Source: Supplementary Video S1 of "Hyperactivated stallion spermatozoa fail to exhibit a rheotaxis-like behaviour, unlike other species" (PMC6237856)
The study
The authors put stallion sperm into a microfluidic channel with a controlled flow of medium and test how flow velocity, medium viscosity and hyperactivation affect their swimming, with human and ram sperm for comparison.

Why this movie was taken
It shows the basic condition, frozen-thawed stallion sperm that were not treated to hyperactivate them, in the channel under flow. Semen from several stallions was thawed, pooled and diluted in TALP medium. No fluorescent marker is described; colours in the image are not said to report anything. The channel is 800 µm wide, 20 µm deep and 58.5 mm long; sperm in it were viewed on an inverted microscope at 200X. Single panel; the printed label and arrow give the flow direction, left to right. The methods give 20 µm/s and 0.9 cP as the usual flow velocity and viscosity, but neither is stated for this movie. Frame interval and scale are not given.

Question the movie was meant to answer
How do the sperm orient and move relative to the flow, and where in the channel do they swim?

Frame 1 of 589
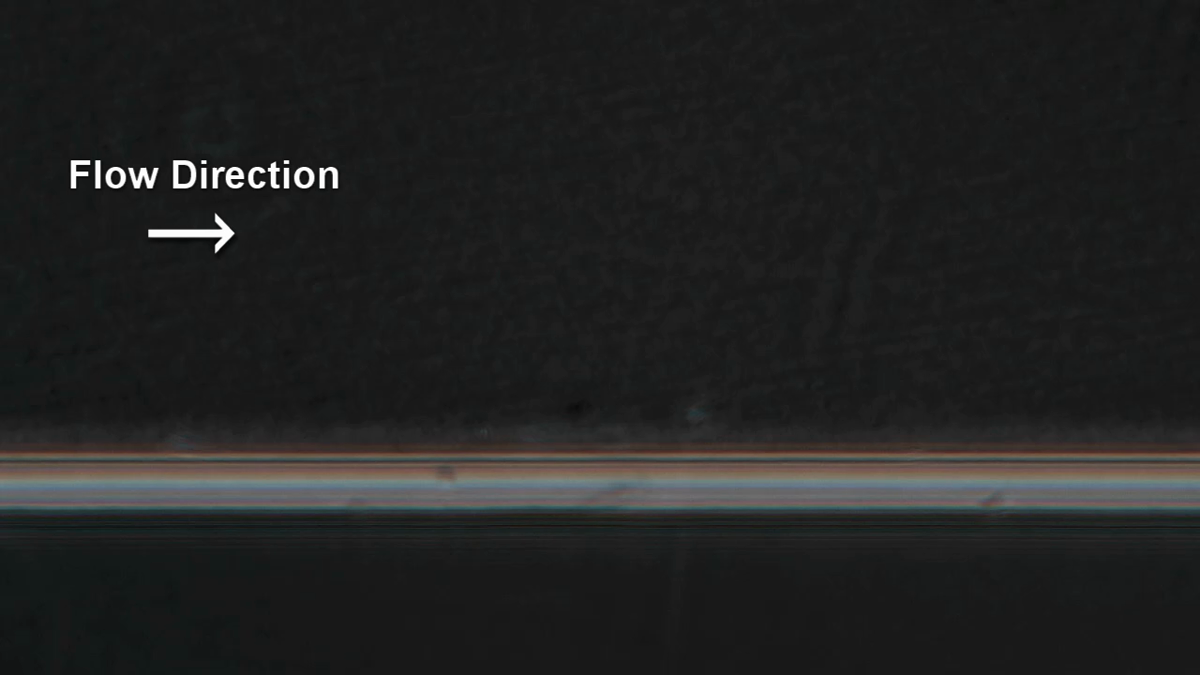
The system is stallion sperm swimming in moving medium beside a wall, a simplified version of the fluid currents sperm meet in the mare's tract. Each cell has a flattened head carrying the nucleus and acrosome, a midpiece packed with mitochondria, and a flagellum that dynein motors bend, using ATP, to push the cell forward. These cells were not hyperactivated, so those that survived freezing and thawing should beat with fairly low, regular bends rather than the deep, asymmetric, calcium-driven whips of hyperactivation.

In other mammals, sperm near a surface tend to turn upstream (rheotaxis). Flow is slowest at the surface, so the head is held in slow fluid while the tail reaches into faster fluid and is swept downstream, leaving the head pointing against the current; in human sperm this turn needs no change in beat or calcium (PMC4804285). Swimmers also collect along walls and in corners, as bull sperm do (PMC4876399). The movie tests whether stallion sperm do both.

At the start, sperm are probably already gathered at the channel's side wall, which forms the bright band; the lumen is probably on the labelled side. Several faint, head-sized spots lie just off the wall and several short dark marks, most of them slanted, lie within the band. They are alike enough to be cells rather than debris. No clear cell is seen in the open lumen, and neither swimming nor flow can be judged yet.

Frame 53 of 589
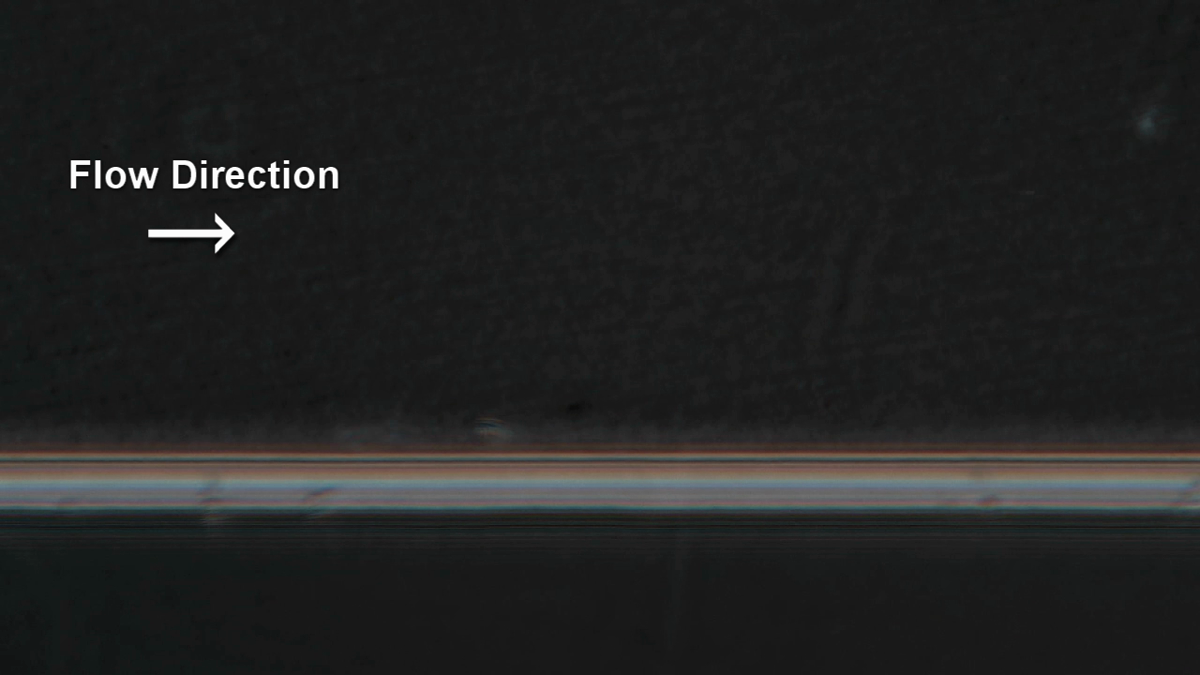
Sperm are swimming upstream along the side wall. Marks within the wall band advance in nearly even steps against the labelled flow, the fastest crossing more than a quarter of the field in under 30 frames, while one cell only creeps. The pale cells just off the wall also all go upstream, and when one sharpens its thin dark tail trails downstream. Passive matter does the opposite: two tiny faint particles out in the lumen drift with the arrow on straight courses along the channel, which shows that the flow is real. The sperm must therefore be live cells whose dynein-driven beat outpaces the fluid around them. The steady progress of most fits regular, non-hyperactivated swimming.

One mark farther downstream stays put, so it is either an attached cell or a wall defect.

The cells just off the wall flash and fade, so different cells can be mistaken for one moving the other way; none of them is carried downstream. Another sperm has entered at the downstream edge, far from the wall, so not everything in the lumen hugs the wall.

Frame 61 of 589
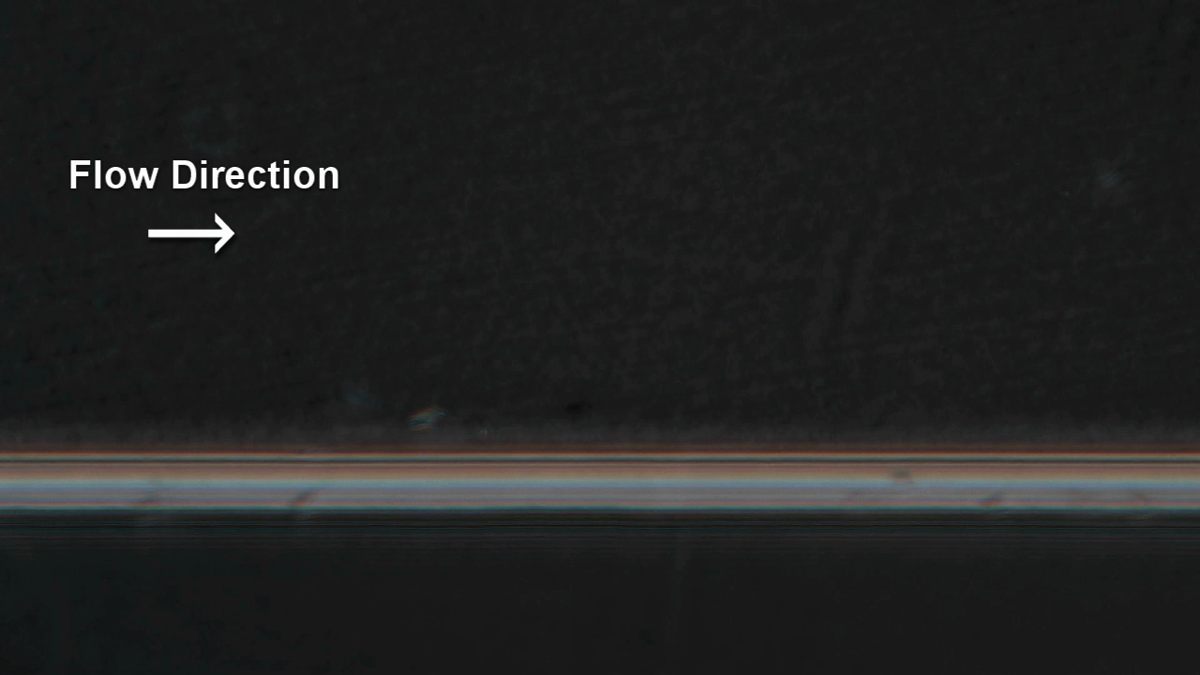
Several sperm are now advancing against the current together, both in the wall band and just beside it, which strengthens the case for active upstream swimming. Cells just off the wall progress upstream, and one drifts slightly into the lumen, so sperm near a wall need not stay pressed against it. Within the band, one cell covers about as much distance as the faster of these, while a neighbour creeps far more slowly, perhaps because its beat is weaker or it drags on a surface. Another cell passes upstream of the fixed mark, which stays put.

The sperm far from the wall moves obliquely, upstream and toward the wall, showing that upstream travel is not confined to the side wall; it may be following the channel's floor or ceiling. Its head leads and a thin dark tail trails behind along the same slant, on the downstream, lumen side, so it is swimming along its own axis. Its brightness, like that of the near-wall cells, flashes and fades, probably as the flattened head rolls with the flagellar beat, although focus changes could contribute.

Close by, a tiny particle is carried straight downstream without shifting sideways. The same fluid that carries the particle away is being outrun by the sperm.

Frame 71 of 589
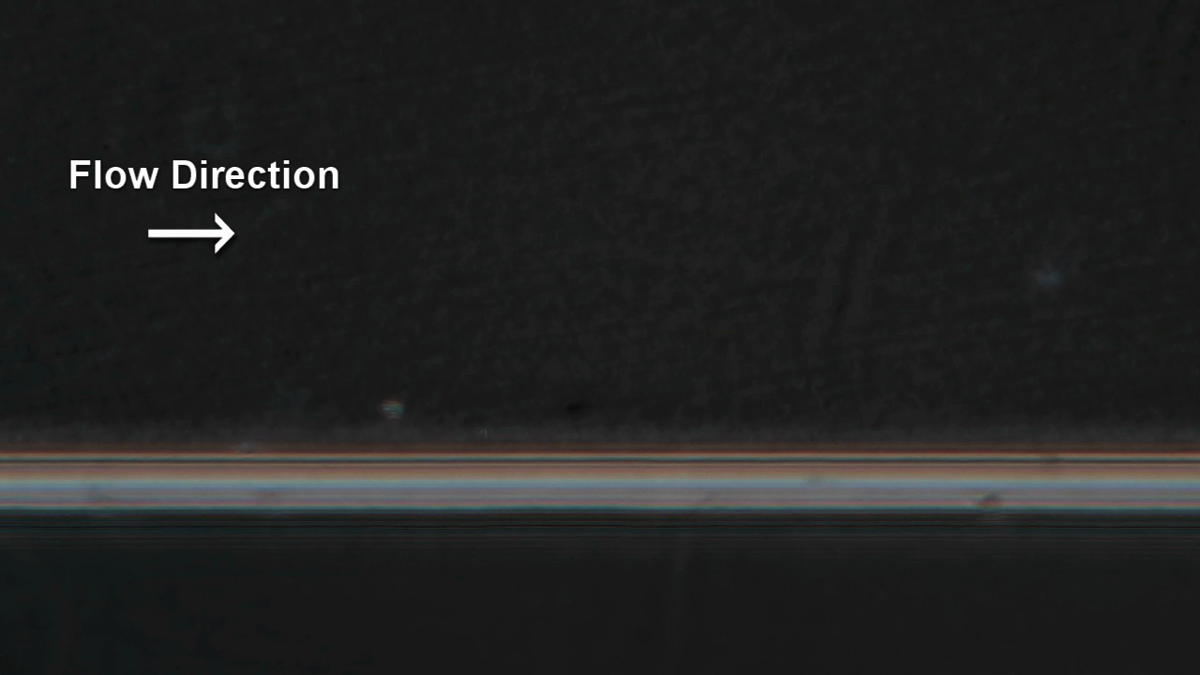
A sperm out in the lumen is now heading for the side wall, which is how free swimmers could be recruited into the wall population. It travels farther across the current than upstream. Since laminar flow would carry particles only along the channel, the sideways progress must come largely from its own beating. It has not reached the wall yet.

The cells already at or near the wall keep gaining against the flow, but at different rates. Of the two just off the wall, the leader covers roughly twice the distance of the follower, so their gap widens, probably reflecting differences in beat strength or in the local flow at each cell's depth. The two most upstream cells in the band also advance slowly. Their dark marks slant, with the upstream end on the wall side, perhaps because the head presses into the wall, although head and tail cannot be distinguished.

The fixed mark downstream still has not moved, so it remains an attached cell or a defect.

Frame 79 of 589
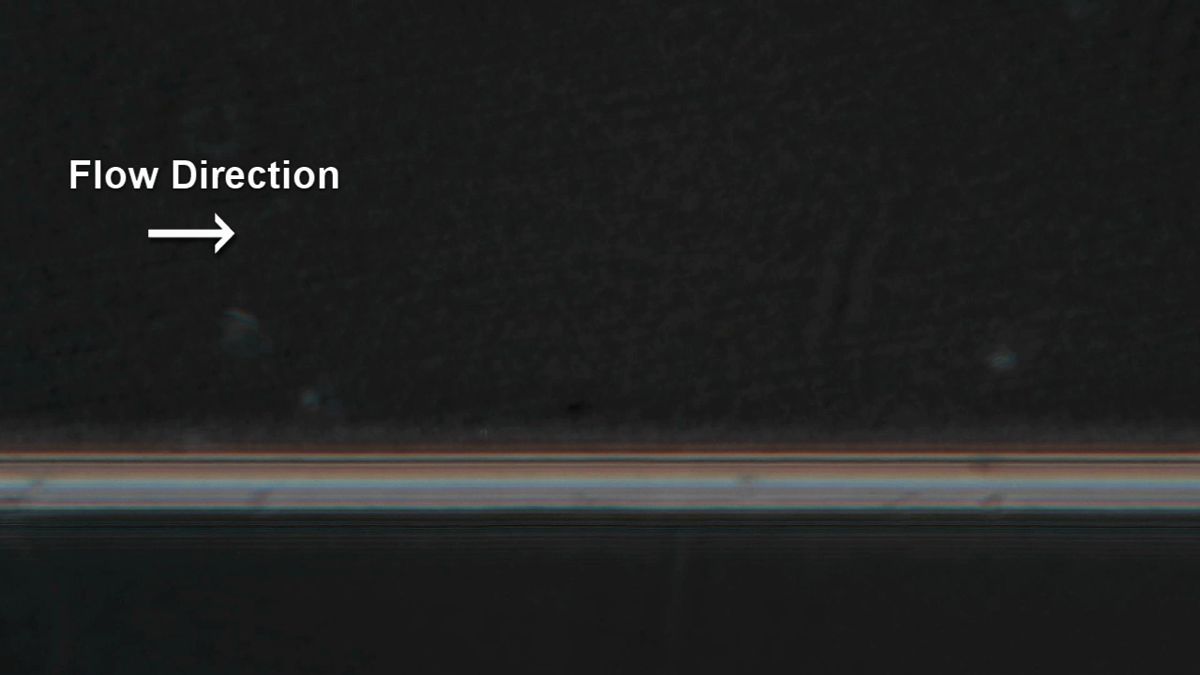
Sperm are heading both toward and away from the side wall while still gaining on the flow. The cell out in the lumen keeps closing on the wall, again moving farther across the current than upstream. Meanwhile a blurred cell near the upstream end moves obliquely away from the wall while still going upstream. Its broad, soft outline suggests it is at another depth, perhaps guided by the channel's floor or ceiling. So closeness to the wall does not hold every cell, probably because small changes in heading or beat asymmetry can turn a swimmer away. A second free sperm also enters from farther across the lumen.

Most marks within the wall band advance steadily, but one of the two most upstream cells has almost stalled while its neighbour pulls ahead. The stalled cell's slanted mark keeps changing shape, so it may still be beating, with its thrust nearly balanced by flow and wall drag or its head lightly stuck. The bright cell just off the wall makes good upstream progress without moving closer to it.

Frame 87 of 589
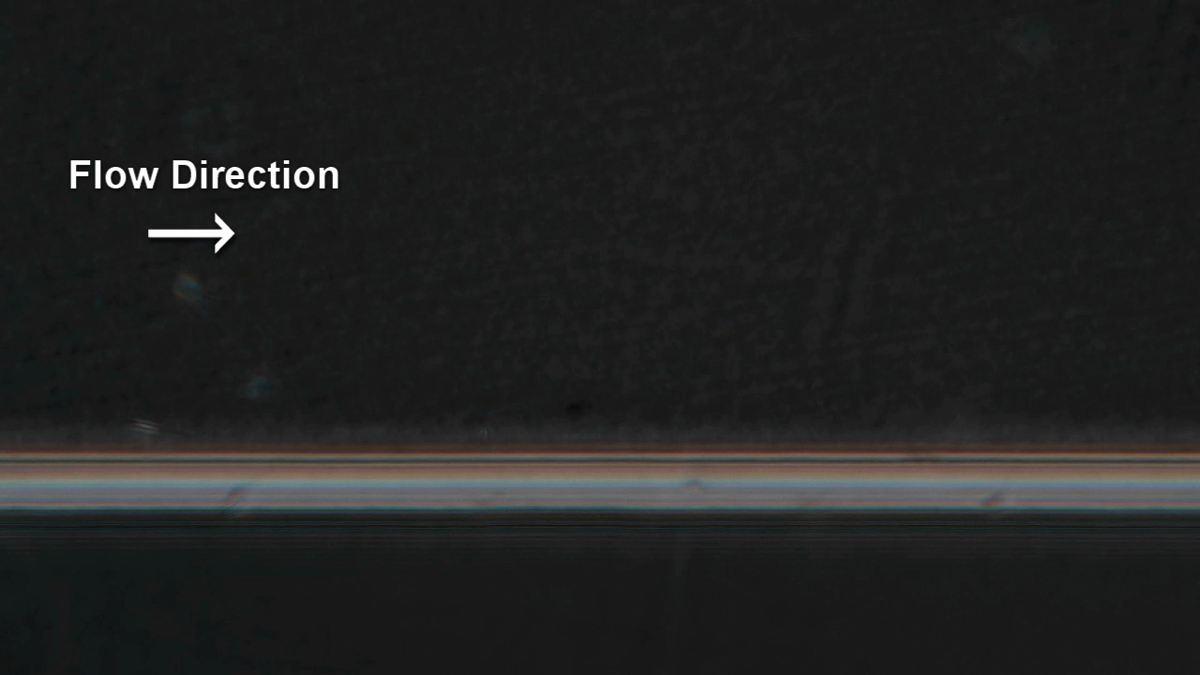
Sperm in the lumen and at the wall keep gaining on the flow, and a second free swimmer is now slanting toward the wall. It came in from farther across the lumen rather than along the channel, and moves upstream with a somewhat smaller drift wallward, so the earlier oblique approach was not unique. That earlier cell has kept closing on the wall and is now only about a head's breadth or two from it, blurred as it rolls or changes depth but not yet in contact.

The blurred cell continues away from the wall, and the bright cell behind it also edges outward, though both still progress upstream. A third, nearest the wall, flashes and travels along it with its thin dark tail trailing downstream, the posture expected for rheotaxis. All three gain similar distances.

Within the wall band, the nearly stalled cell creeps forward again at about half a neighbour's pace, so it is not firmly stuck; intermittent drag or a weak beat fits better. The fixed mark stays put.

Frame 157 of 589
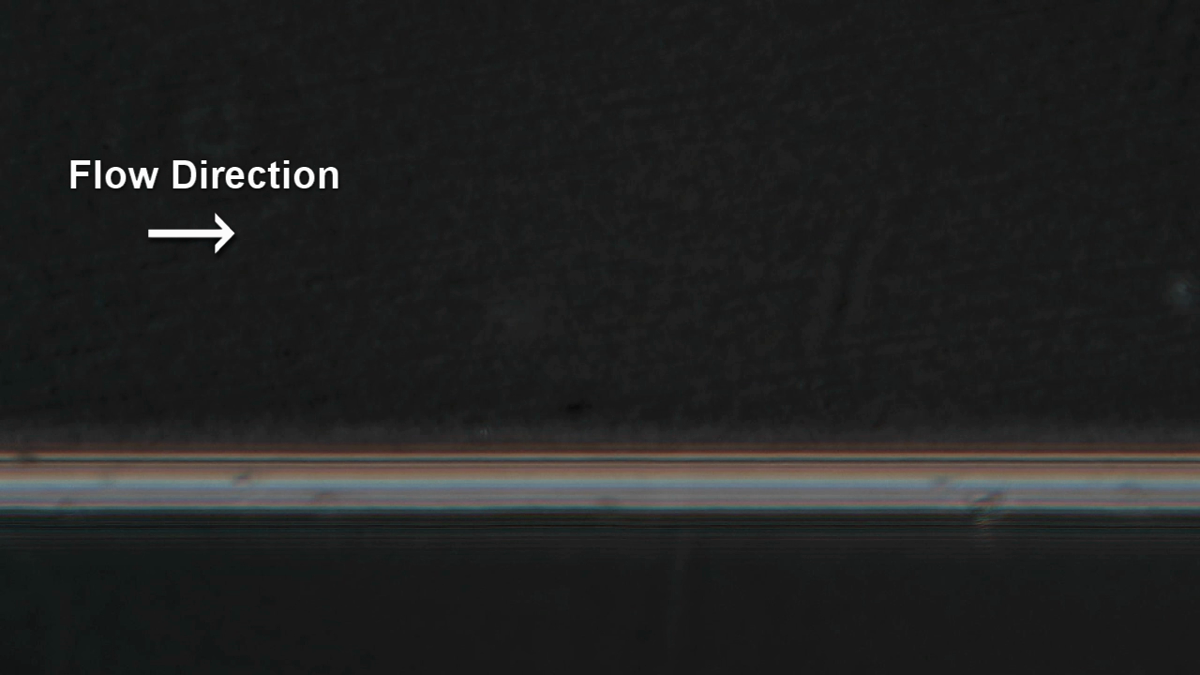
A free sperm reaches the side wall and joins the traffic along it, the first arrival seen. The cell that crossed the lumen earlier touches the wall a few frames into this interval, its tail still trailing downstream and toward the lumen, then continues upstream along the band's lumen side. This is how free swimmers can be recruited to a wall.

The second free swimmer follows on a steady oblique heading, gaining nearly twice as much ground upstream as wallward, but has not reached the wall. It keeps pace with the slower marks in the wall band, while the fastest, close to the band's outer edge, cover up to twice as much ground. They may lie in the corner, where flow should be slowest. A tiny particle in the lumen meanwhile drifts slowly downstream without moving sideways, so sideways progress must be the sperm's own.

The earlier trio leaves upstream. Two stay close to the wall, while the third veers farther across the current than upstream, so cells also leave the wall's neighbourhood.

Fresh sperm enter the band from downstream. One runs up to the fixed mark and halts beside it, which changes the mark's outline. Another lumen cell appears downstream.

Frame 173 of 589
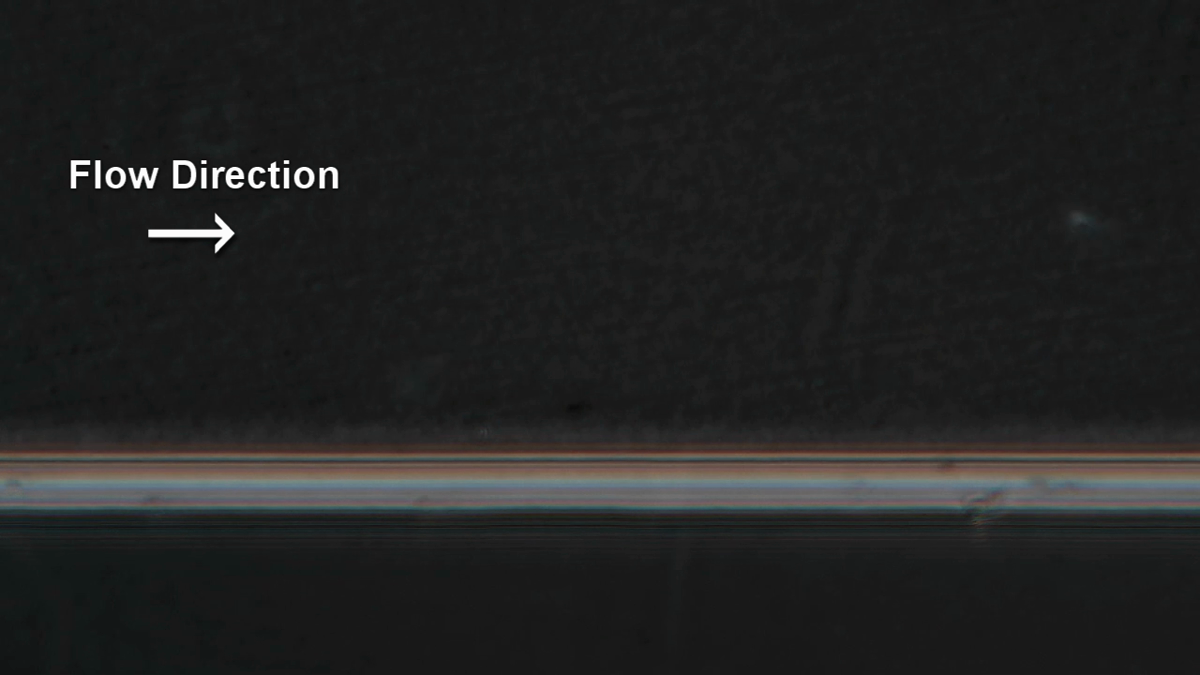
One free sperm shows its orientation clearly: as it swims up-current, a bright head leads and a thin dark tail trails downstream. This repeats the posture expected for rheotaxis, now in a cell out in the lumen that is moving away from the wall. The cell was already facing upstream when its tail became visible, so the turn itself was not seen, and the posture alone cannot show that flow caused it.

That sperm also swims steadily away from the side wall, while the blurred swimmer farther upstream keeps approaching it. Both gain ground against the flow, so an upstream bias leaves room for different sideways headings. The leaving cell sharpens, dims and brightens again, consistent with rolling or small changes in depth. The approaching cell is close to the wall but has not yet touched it.

Marks within the wall band continue upstream. The sperm that halted beside the fixed mark stays there and keeps changing shape, so it is probably still beating, perhaps caught on whatever is stuck there, while other cells pass it.

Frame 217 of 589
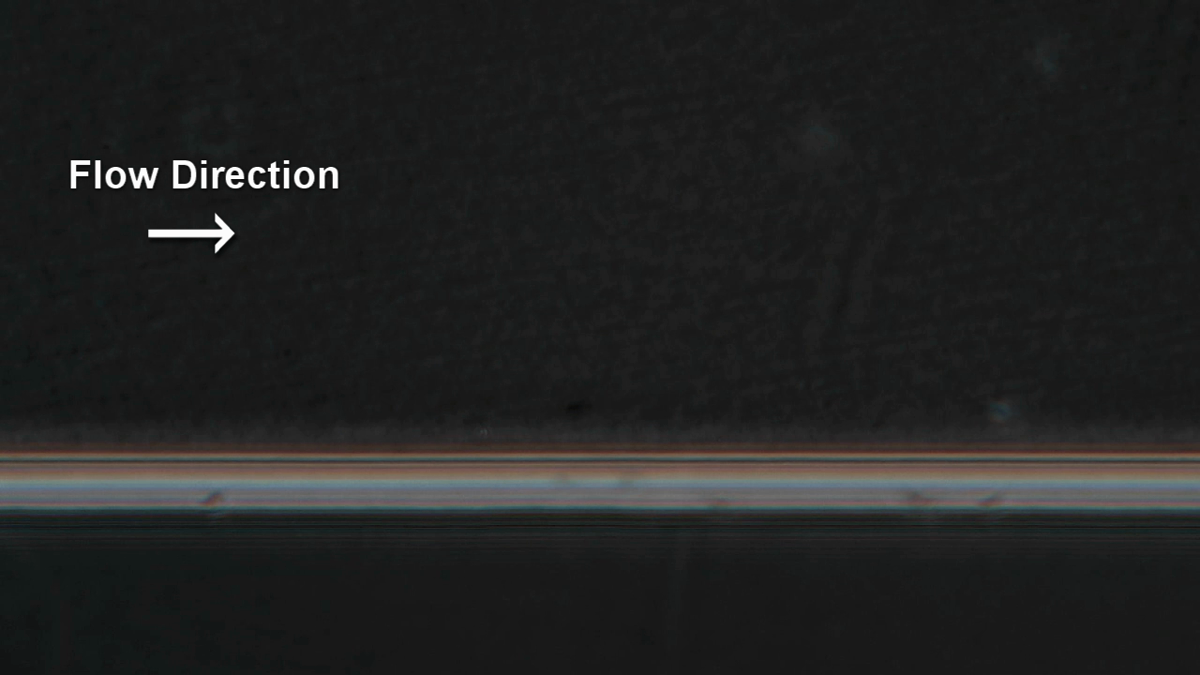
Sperm are exchanging between lumen and wall in both directions. The blurred swimmer reaches the wall, turns into a dark mark as it enters the band, crosses to the band's outer edge and then stops there, still holding its place at the end. Farther downstream the reverse happens: a cell running along the band's lumen side lifts off and becomes the bright swimmer just off the wall.

The sperm last seen leaving the wall goes on outward, slants back wallward while advancing upstream, then turns outward again. On that last leg it moves almost straight across the current and gains little upstream, so upstream swimming is a bias rather than a locked heading; beat asymmetry or a change of depth could explain the turn.

A new cell far out in the lumen is the first not to head upstream. Its bright head points at the wall, its tail trails toward the lumen, and it swims almost straight across while sliding downstream, as expected if a swimmer lying broadside is carried by the flow.

The sperm caught beside the fixed mark, joined for a time by others, breaks free after about 65 frames and leaves quickly upstream. Its hold was therefore temporary, while the fixed mark itself remains.

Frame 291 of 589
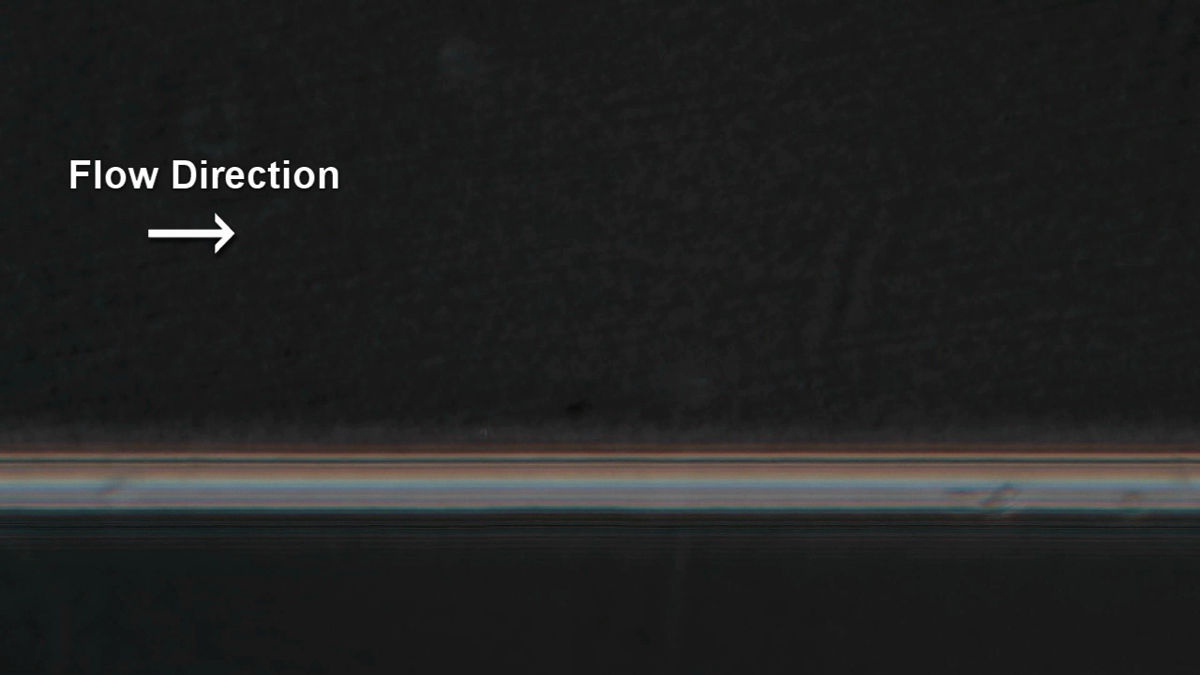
A sperm appears to turn into the current at the wall. The cell that came in broadside from far out in the lumen keeps swimming head-first at the wall with its tail behind it, sliding downstream as it goes. It meets the wall at the very edge of view, sinks into the band, and within about ten frames a dark mark from the same spot travels upstream. It is probably the same cell, although part of it is hidden at the edge during the turn. A wall that stops the head while flow swings the tail would do this.

Other cells cross the opposite way. One that had just left the wall swims out in an almost straight oblique path, covering roughly two-thirds as much ground outward as upstream. A second lifts out of the band downstream, swings outward, then slants back and levels off just short of the wall. The meandering cell turns briefly wallward, then outward again, and leaves view.

The sperm that had halted at the band's outer edge starts moving again and leaves upstream after about 20 frames at rest, so its stop was temporary. Newcomers enter the band from downstream. One reaches the fixed mark, which had stood alone in the same place beforehand, supporting something truly stationary there, perhaps a stuck sperm given its cell-like slant.

